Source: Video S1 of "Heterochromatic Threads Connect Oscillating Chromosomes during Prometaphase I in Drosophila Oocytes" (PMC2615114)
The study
The authors film living Drosophila melanogaster oocytes, and also examine fixed ones, to follow how chromosomes behave in meiosis I before the metaphase arrest, in particular homologs that have not recombined (achiasmate).

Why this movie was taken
It covers the early period, around germinal vesicle (oocyte nucleus) breakdown and spindle assembly, in an FM7/X oocyte. FM7 is a balancer chromosome that suppresses X recombination, so the two X chromosomes are achiasmate; the authors compare this with X/X oocytes. An oocyte of about stage 13, dissected from a 2-3 day old female, was injected with OliGreen (DNA, green) and rhodamine-conjugated tubulin (microtubules, red) and kept in halocarbon oil at 23-24°C. Single panel, both colours merged. Each frame is a maximum projection of 10 confocal planes 1 µm apart, about 40 s between frames; the printed clock runs from 0.00 to 59.14 min. No scale bar; the magnification used for this movie is not stated.

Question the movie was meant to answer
How do the DNA and the microtubules behave and change over this period in an oocyte whose X chromosomes have not recombined?

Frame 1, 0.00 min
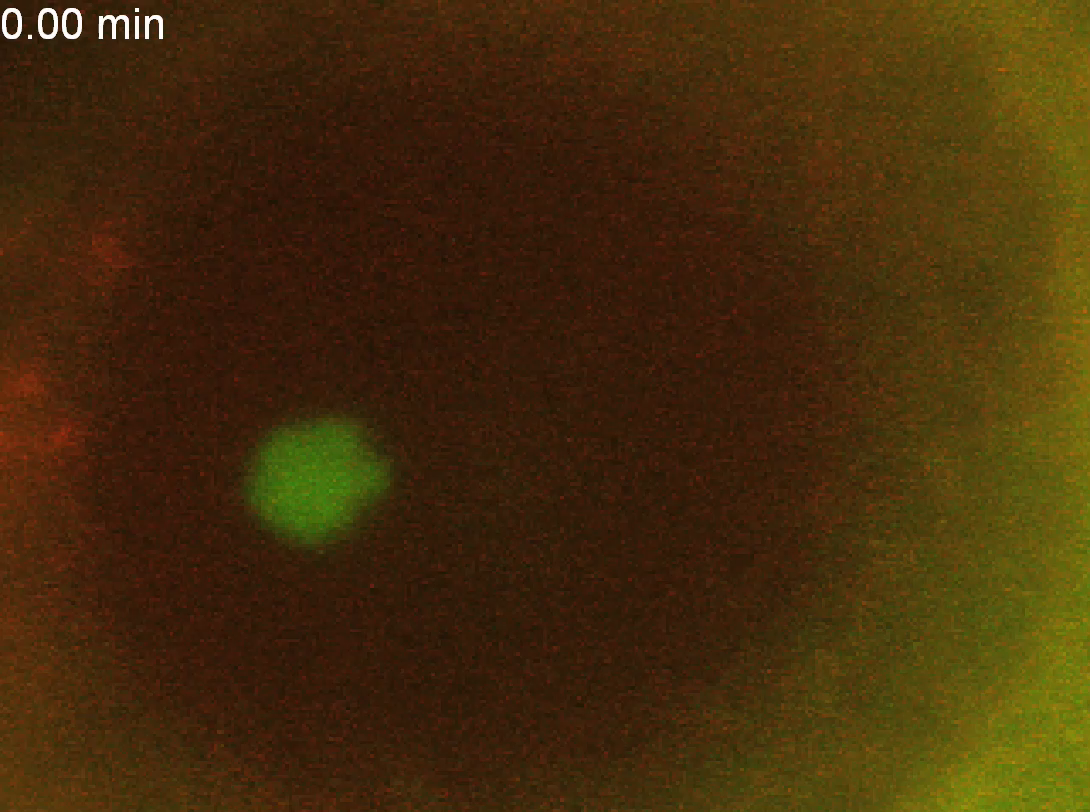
This oocyte is still in prophase, with its nucleus (the germinal vesicle) apparently intact and all its chromosomes packed into one karyosome. OliGreen marks that karyosome as a single compact mass, lying off-centre near one edge of a large, dark, rounded territory. Rhodamine-tubulin is weak throughout this territory and stronger in the surrounding cytoplasm, as expected if the nuclear envelope still keeps tubulin away from the DNA. A few brighter tubulin patches sit just outside the nucleus on the side nearest the karyosome, but no microtubules contact the chromosomes.

Drosophila oocytes are known to lack centrosomes: after the envelope breaks down, microtubules gather around the chromosomes, and motors and crosslinkers bundle them into a bipolar spindle. Crossovers (chiasmata) normally link homologs so that they resist poleward pull. Here FM7 leaves the X pair without that link, and the tiny fourth chromosomes never recombine; other work shows such homologs rely on heterochromatic pairing. The movie tests how these chromosomes behave as the spindle forms.

The karyosome's slight bulge could be an uneven chromosome arrangement, but at this resolution no individual chromosome can be identified, and nothing has visibly separated from the mass.

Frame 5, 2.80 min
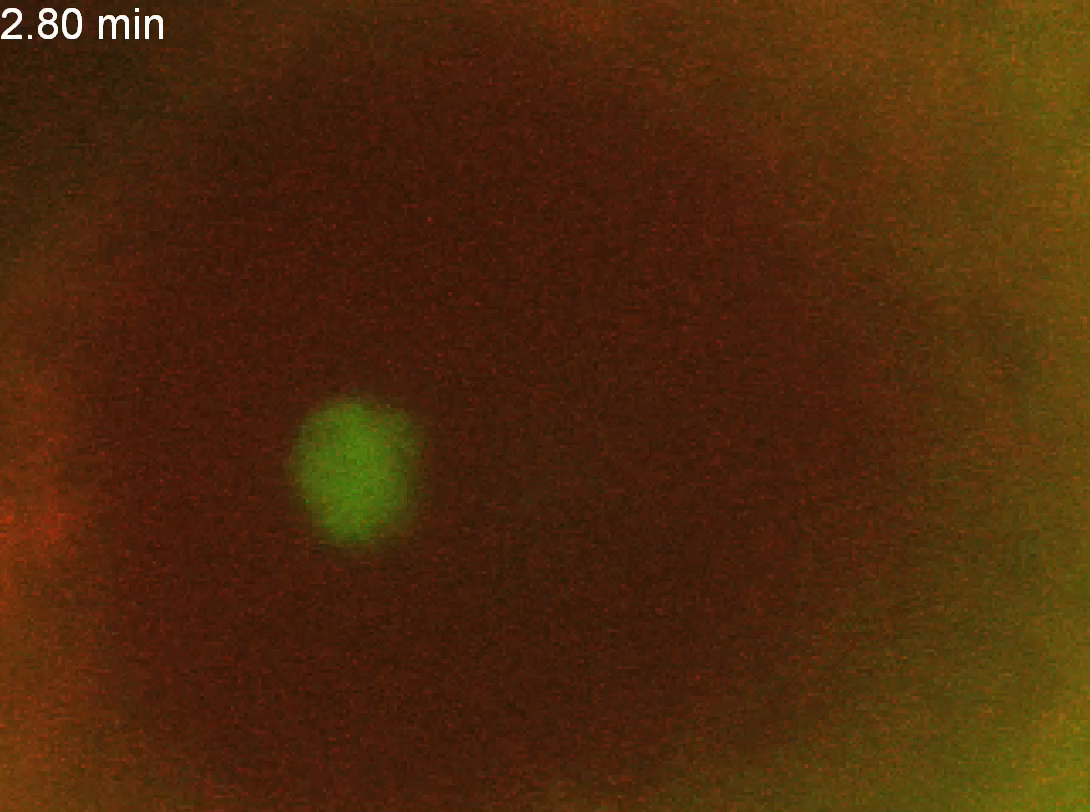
The germinal vesicle envelope is probably starting to leak, the first step of its breakdown. Rhodamine-tubulin rises steadily and evenly throughout the nuclear territory over these 2.8 minutes, so the nucleus stands out less from the cytoplasm, although its rounded outline is still recognisable. A gradual, diffuse rise fits soluble tubulin seeping in through failing pores or small gaps better than a sudden collapse of the envelope. Drift in focus could contribute, since the tubulin patches outside the nucleus also blur and shift.

Tubulin has not yet organised around the DNA: no fibres or bright rim appear at the karyosome. The chromosomes may first need a higher local supply of tubulin and assembly factors.

The karyosome stays in one piece but shifts slightly, and its bulge changes position as its outline becomes a little longer. With no microtubules visible on it, this looks more like passive rolling within the nucleus than spindle pulling, and no achiasmate chromosome has separated.

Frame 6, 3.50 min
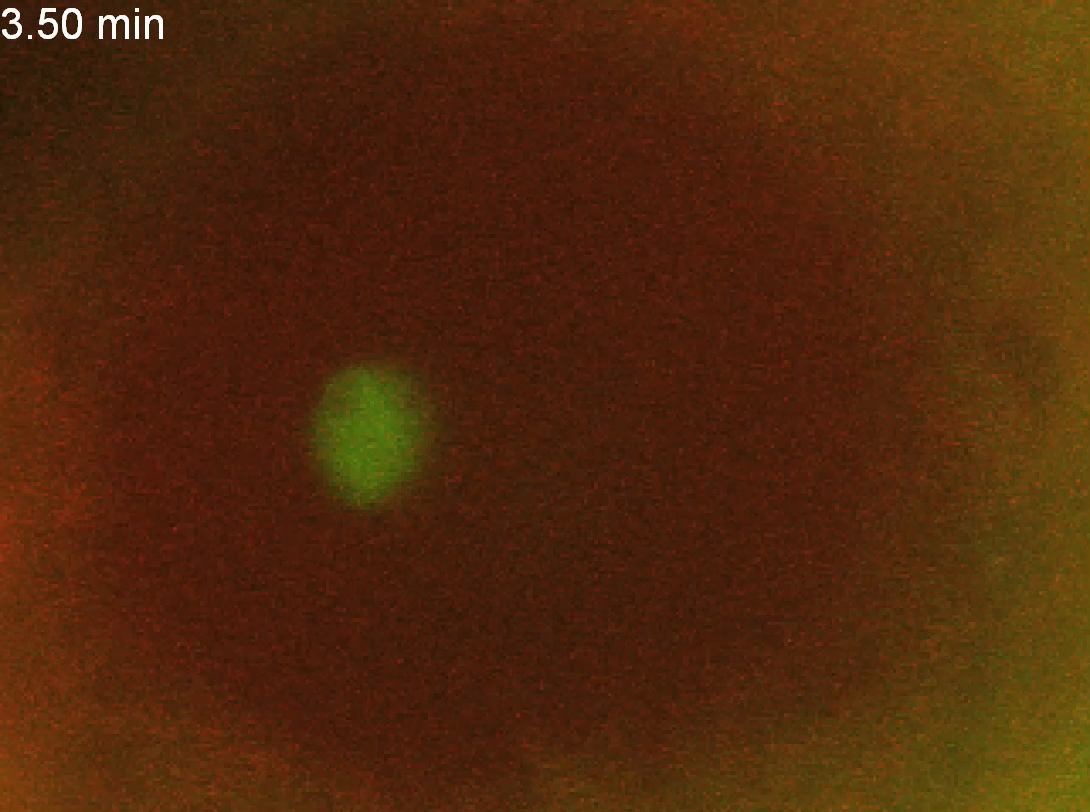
The oocyte is still in the leaky phase of germinal vesicle breakdown, and tubulin keeps entering, with no sign yet of spindle assembly. Over these 40 seconds rhodamine-tubulin inside the nuclear territory rises by about 8%, a slightly bigger step than in any earlier interval, while the area outside the oocyte does not brighten. The cytoplasm brightens slightly too, so a little more labelled tubulin may be reaching the imaged region, but the nucleus gains on it. The territory still stands out from the brighter cytoplasm, so tubulin has not equalised. Either the envelope still restricts entry, or its remnants and the nuclear contents are slowing mixing; these frames cannot separate the two.

The karyosome shifts by a little under half its width, and the nuclear border and nearby cytoplasm appear to shift the same way, so the oocyte or its contents probably account for much of the movement. This is not evidence of force on the chromosomes, and no microtubules are visible at the DNA.

The karyosome now looks like a smoother oval, its side bulge less distinct. Slight rotation or a change in focus could explain this as well as rearrangement of the chromosomes, and nothing, including any achiasmate homolog, has separated.

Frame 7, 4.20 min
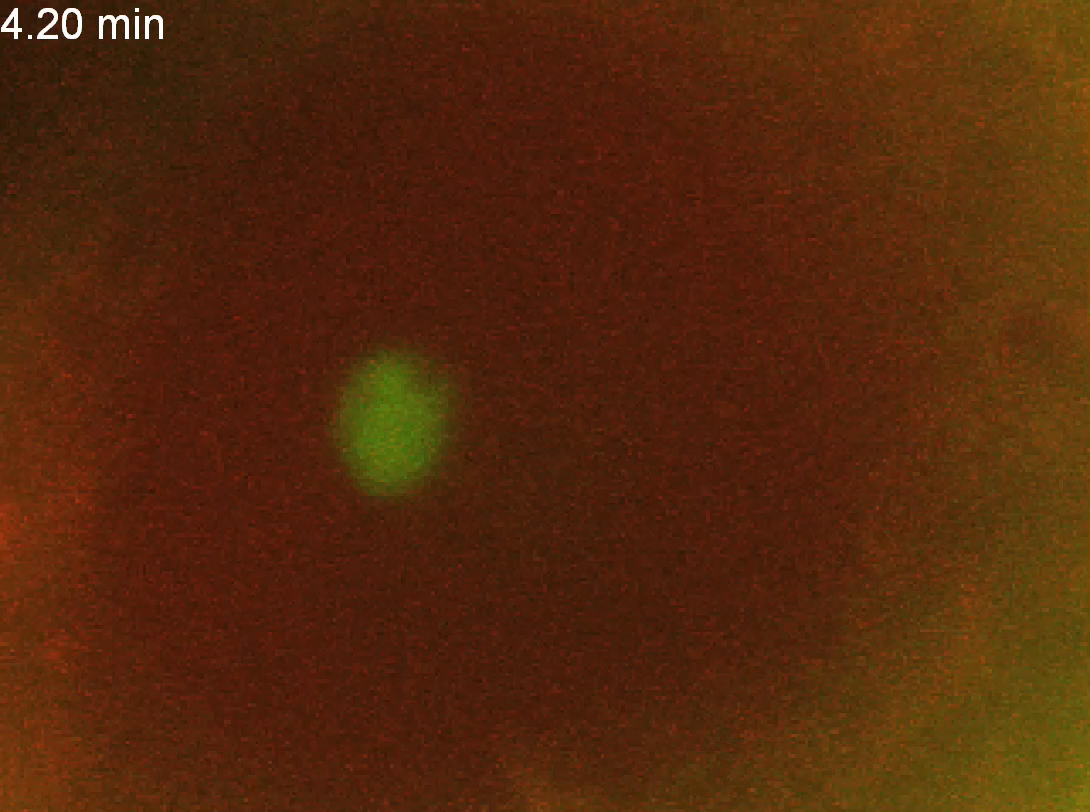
Germinal vesicle breakdown is advancing as a steady leak. Rhodamine-tubulin inside the nuclear territory climbs by another 6% or so in 40 seconds while the nearby cytoplasm changes much less, so the nucleus is slowly catching up. The rounded boundary with the brighter cytoplasm remains, so mixing is incomplete. No fibres or tubulin rim mark the karyosome, which means spindle assembly has not visibly begun.

The karyosome moves about a quarter of its own width toward the nuclear interior, away from the nearest border. The surroundings are too featureless to show whether they moved with it, so this could be motion within the nucleus or drift of the whole. Flow of nuclear contents as the envelope fails, or loosening of whatever held the karyosome near the edge, could move it, as could slow rotation of the nucleus or a focus change. Without visible microtubules at the DNA, spindle pulling is unsupported.

A faint shoulder is again visible on the karyosome's inward-facing side, consistent with the mass turning to show an uneven surface. It remains joined to the rest, so no achiasmate homolog can be said to have separated.

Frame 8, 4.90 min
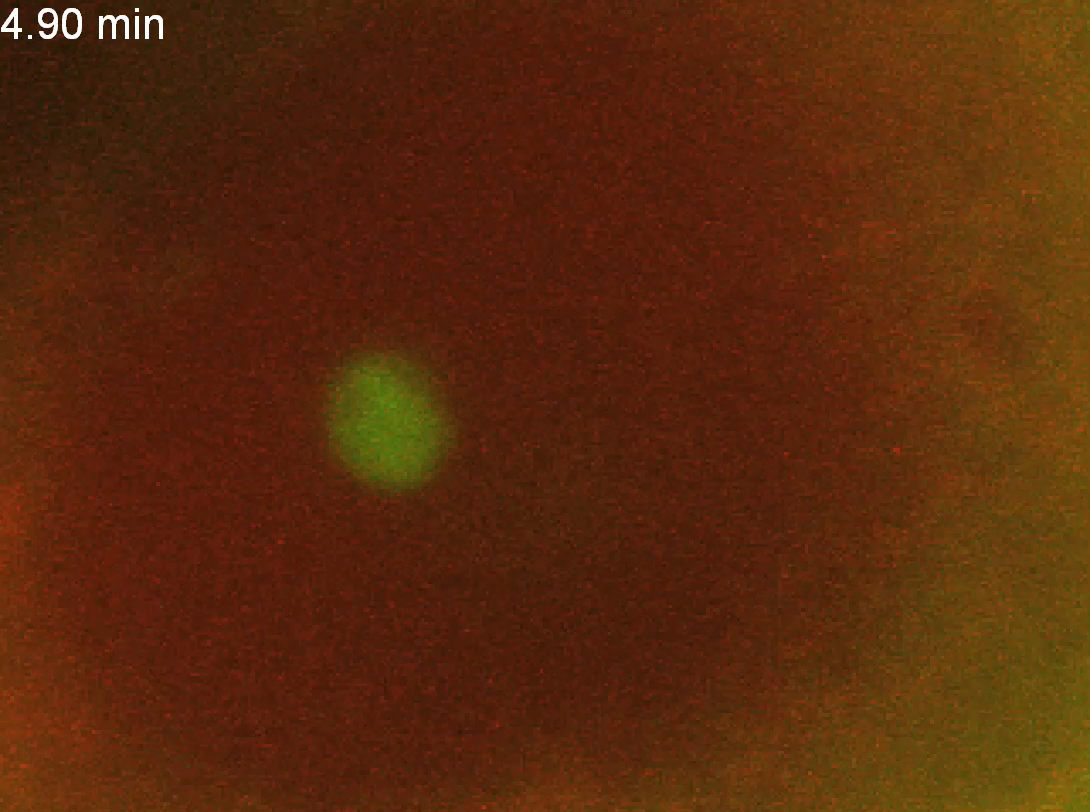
Germinal vesicle breakdown continues without visible spindle assembly. Rhodamine-tubulin inside the nuclear territory rises by about 8% more, faster than in the previous interval, and now stands about halfway to the cytoplasmic level. On the side nearest the karyosome the cytoplasm stays about as bright as before, apart from a few patches that fade, so the border there is harder to place mainly because the nucleus has brightened. The far side still shows a clear step, partly because its cytoplasm brightens too. Tubulin could be entering more freely on the near side, but that side began with a smaller difference to lose, so this is not firm evidence that the envelope opens there first.

The karyosome stays almost in place, so its inward movement did not continue. Its long axis now tilts and the shoulder merges into a broader oval, which fits the mass turning, though slight internal rearrangement is possible. No tubulin rim or fibres touch it, so microtubule pulling remains unsupported, and no chromosome has visibly separated.

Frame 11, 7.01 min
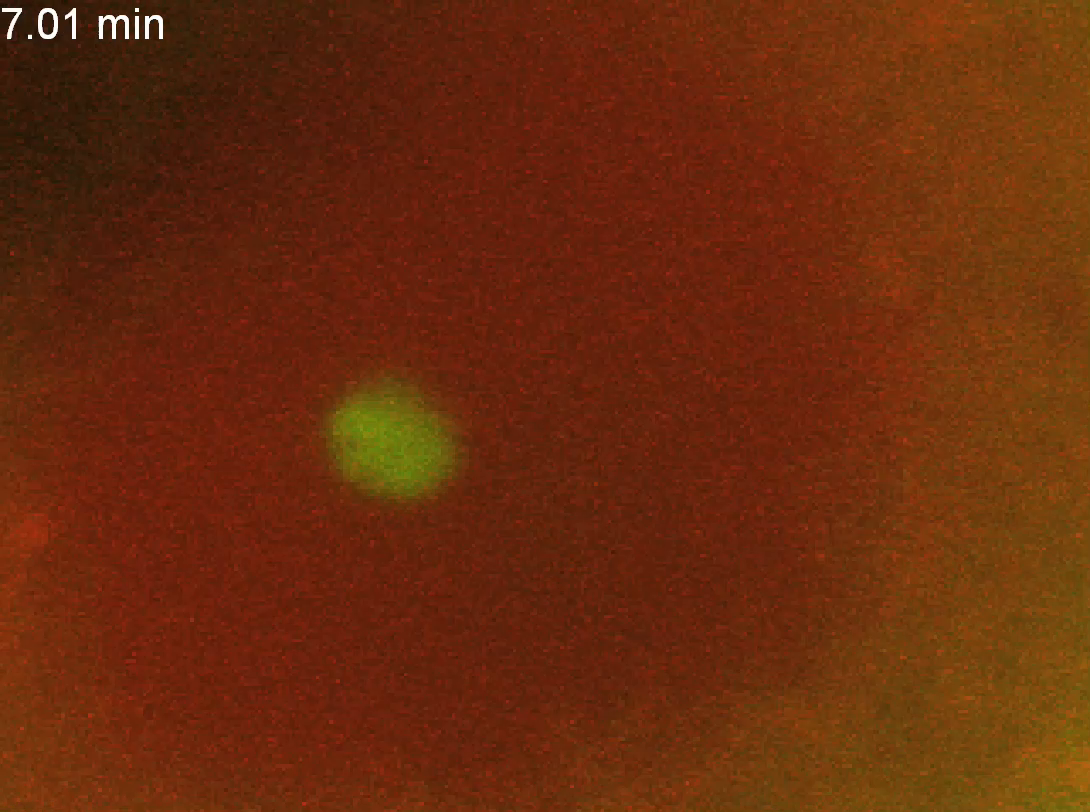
Tubulin entry into the germinal vesicle is continuing without a break and getting faster, so envelope breakdown is advancing. Rhodamine-tubulin climbs frame by frame, by about a quarter over these two minutes, while the cytoplasm on the far side rises only about half as much. Above the level outside the oocyte, the nuclear signal is now roughly 70% of the cytoplasmic one. The far border is still visible but softer, so mixing remains incomplete. The diffuse rise again fits seepage through a failing envelope.

The karyosome gains rhodamine signal only in step with the nucleoplasm around it. Its slight excess over its surroundings was present from the first frame and is no larger now, so it probably reflects spillover from OliGreen rather than tubulin binding the chromosomes. No rim or fibres are resolved, and spindle assembly has not begun.

The karyosome wobbles back and forth with little net travel, and its long axis keeps tilting, which fits passive turning in loosened nuclear contents better than sustained pulling. It stays one compact mass, with no achiasmate homolog visibly separate.

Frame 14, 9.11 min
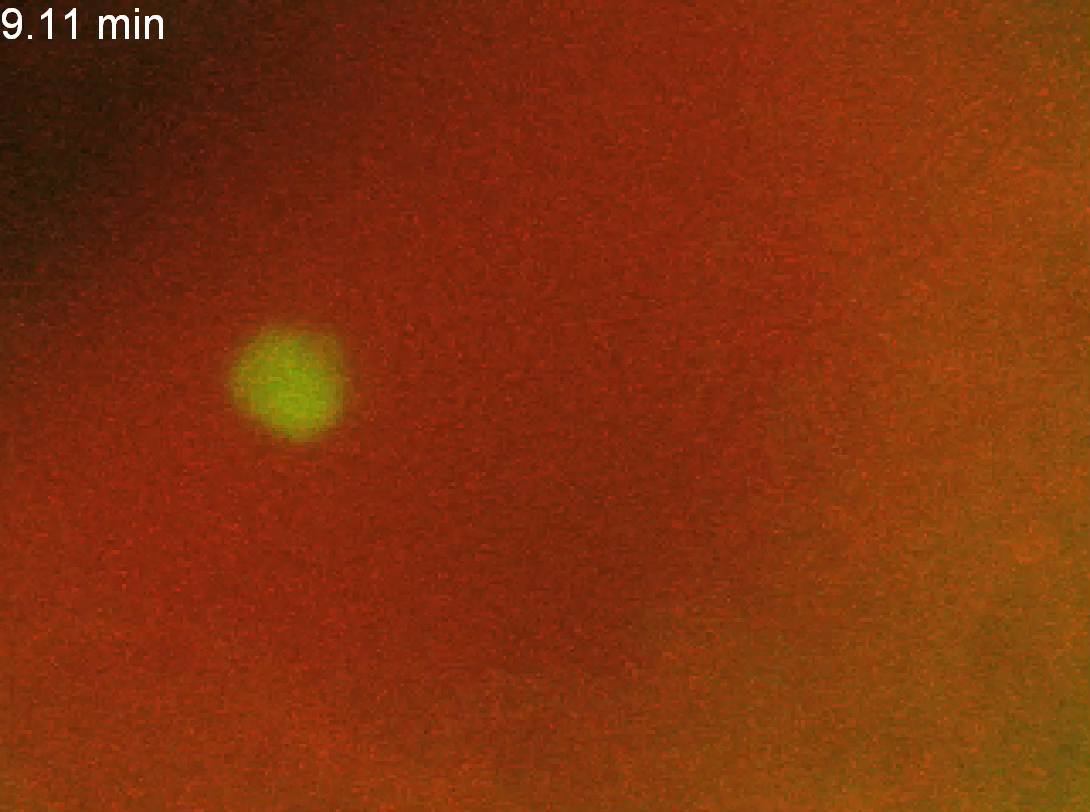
Tubulin is entering the germinal vesicle at its fastest rate so far, and breakdown now looks well advanced. Rhodamine-tubulin rises in every frame throughout the nuclear territory, by nearly 30% in two minutes. The cytoplasm beyond the far border brightens by a similar amount, so part of this rise is more labelled tubulin reaching the imaged region, or a change in focus. The nucleus still gains on it, reaching about 80% of the cytoplasmic level, and the border fades into a broad gradient by 9.11 min, as expected if the envelope is becoming a weaker barrier.

The karyosome travels about its own width, fastest at first and slowing in the last step. The far nuclear border and tubulin-rich cytoplasm shift partly the same way, so flow or drift of the oocyte's contents probably carries much of this movement. The dark area beyond the near side does not move along with it, so the karyosome may also be moving relative to its surroundings. No microtubules are seen that could pull it.

Rhodamine signal at the karyosome rises no faster than its surroundings, so tubulin is still not gathering on the chromosomes. The mass looks rounder, with a shoulder briefly clearer at 8.41 min, consistent with turning. No chromosome visibly separates.

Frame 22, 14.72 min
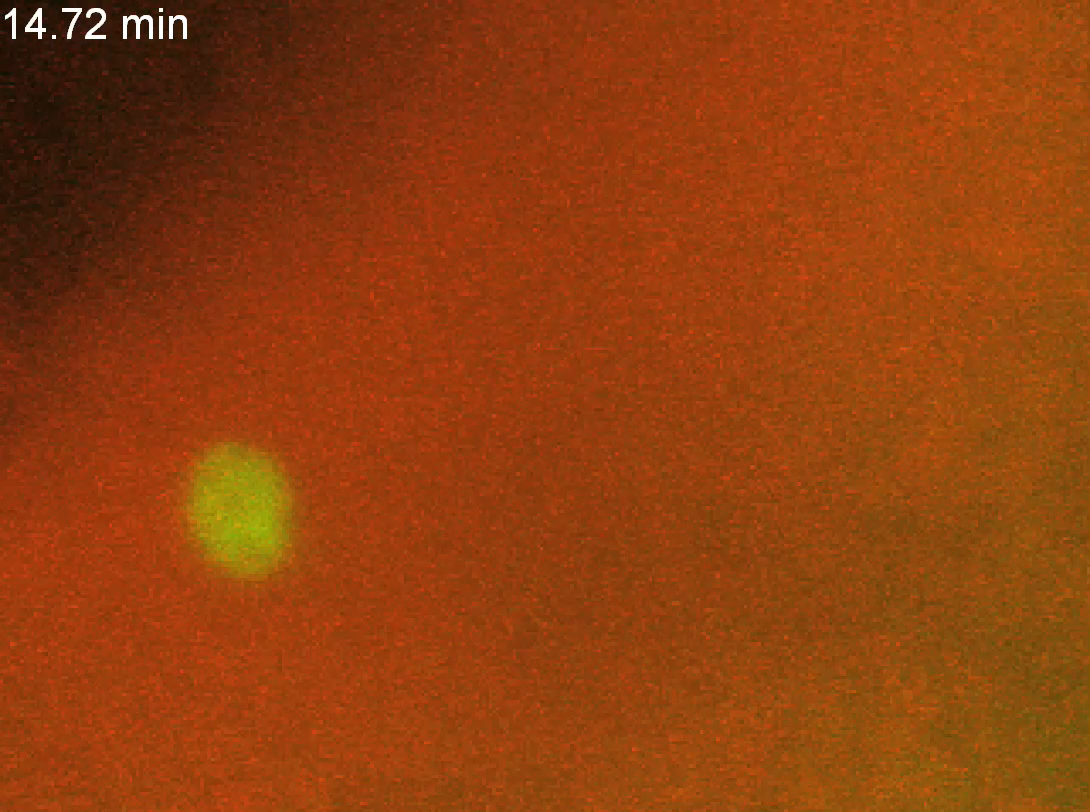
The germinal vesicle has now largely lost its barrier, and its contents have equilibrated with the cytoplasm. Rhodamine-tubulin in the former nuclear territory rises until about 11 min and then levels off, while the cytoplasm beyond it stops rising and dims slightly. By 13-15 min the two match and the far border has dissolved. The diffuse cytoplasmic signal in the OliGreen channel, whose source is unclear, also extends further into this territory and is still rising at 14.72 min. That suggests cytoplasm itself is entering, more slowly than soluble tubulin, although shifting focus could add to it.

The karyosome moves inward by about its own width, mostly between 9.81 and 11.21 min, then drifts back toward the dark margin. This reversal fits flow in loosened contents better than steady microtubule pulling. Its ragged outline at 11.21 min and dimmer signal at 11.91 min do not last, so they probably reflect movement during the stack or out of focus.

The chromosomes end as a longer, smooth oval, by turning or slight rearrangement. No tubulin rim or fibres surround them, and the karyosome is now no brighter in tubulin than its surroundings. A full supply of tubulin for several minutes has therefore not yet triggered visible spindle assembly, and no achiasmate homolog has separated.

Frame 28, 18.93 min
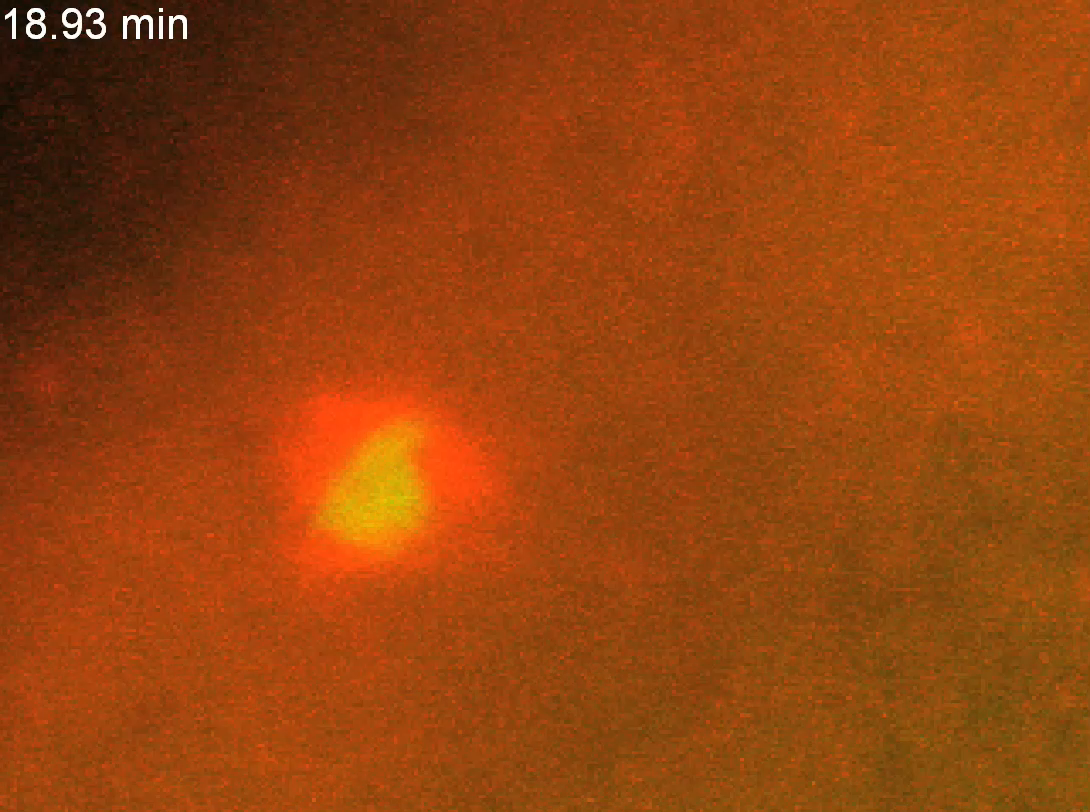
Spindle assembly has begun, with microtubules gathering directly around the chromosomes. Until 16.82 min the karyosome turns and rounds with no tubulin rim. At 17.52 min rhodamine-tubulin concentrates on its margin-facing side, by 18.23 min it spreads around most of the mass, and by 18.93 min it forms a bright, lobed cloud with no clear poles. Tubulin had already filled the territory for minutes, so the switch probably reflects local activation of nucleation or stabilisation near chromatin; in other work on these oocytes, the chromosomal passenger complex is needed for this. The one-sided start could reflect uneven capture of microtubules or viewing angle.

The karyosome changes from round to a wedge with a pointed tip between two tubulin lobes, the first deformation that plausibly reflects microtubule forces, though turning could contribute. It also moves inward by about its own width, mostly after 16.82 min, but drift of the surroundings probably accounts for part of this. The chromosomes remain one mass; no achiasmate homolog has visibly separated.

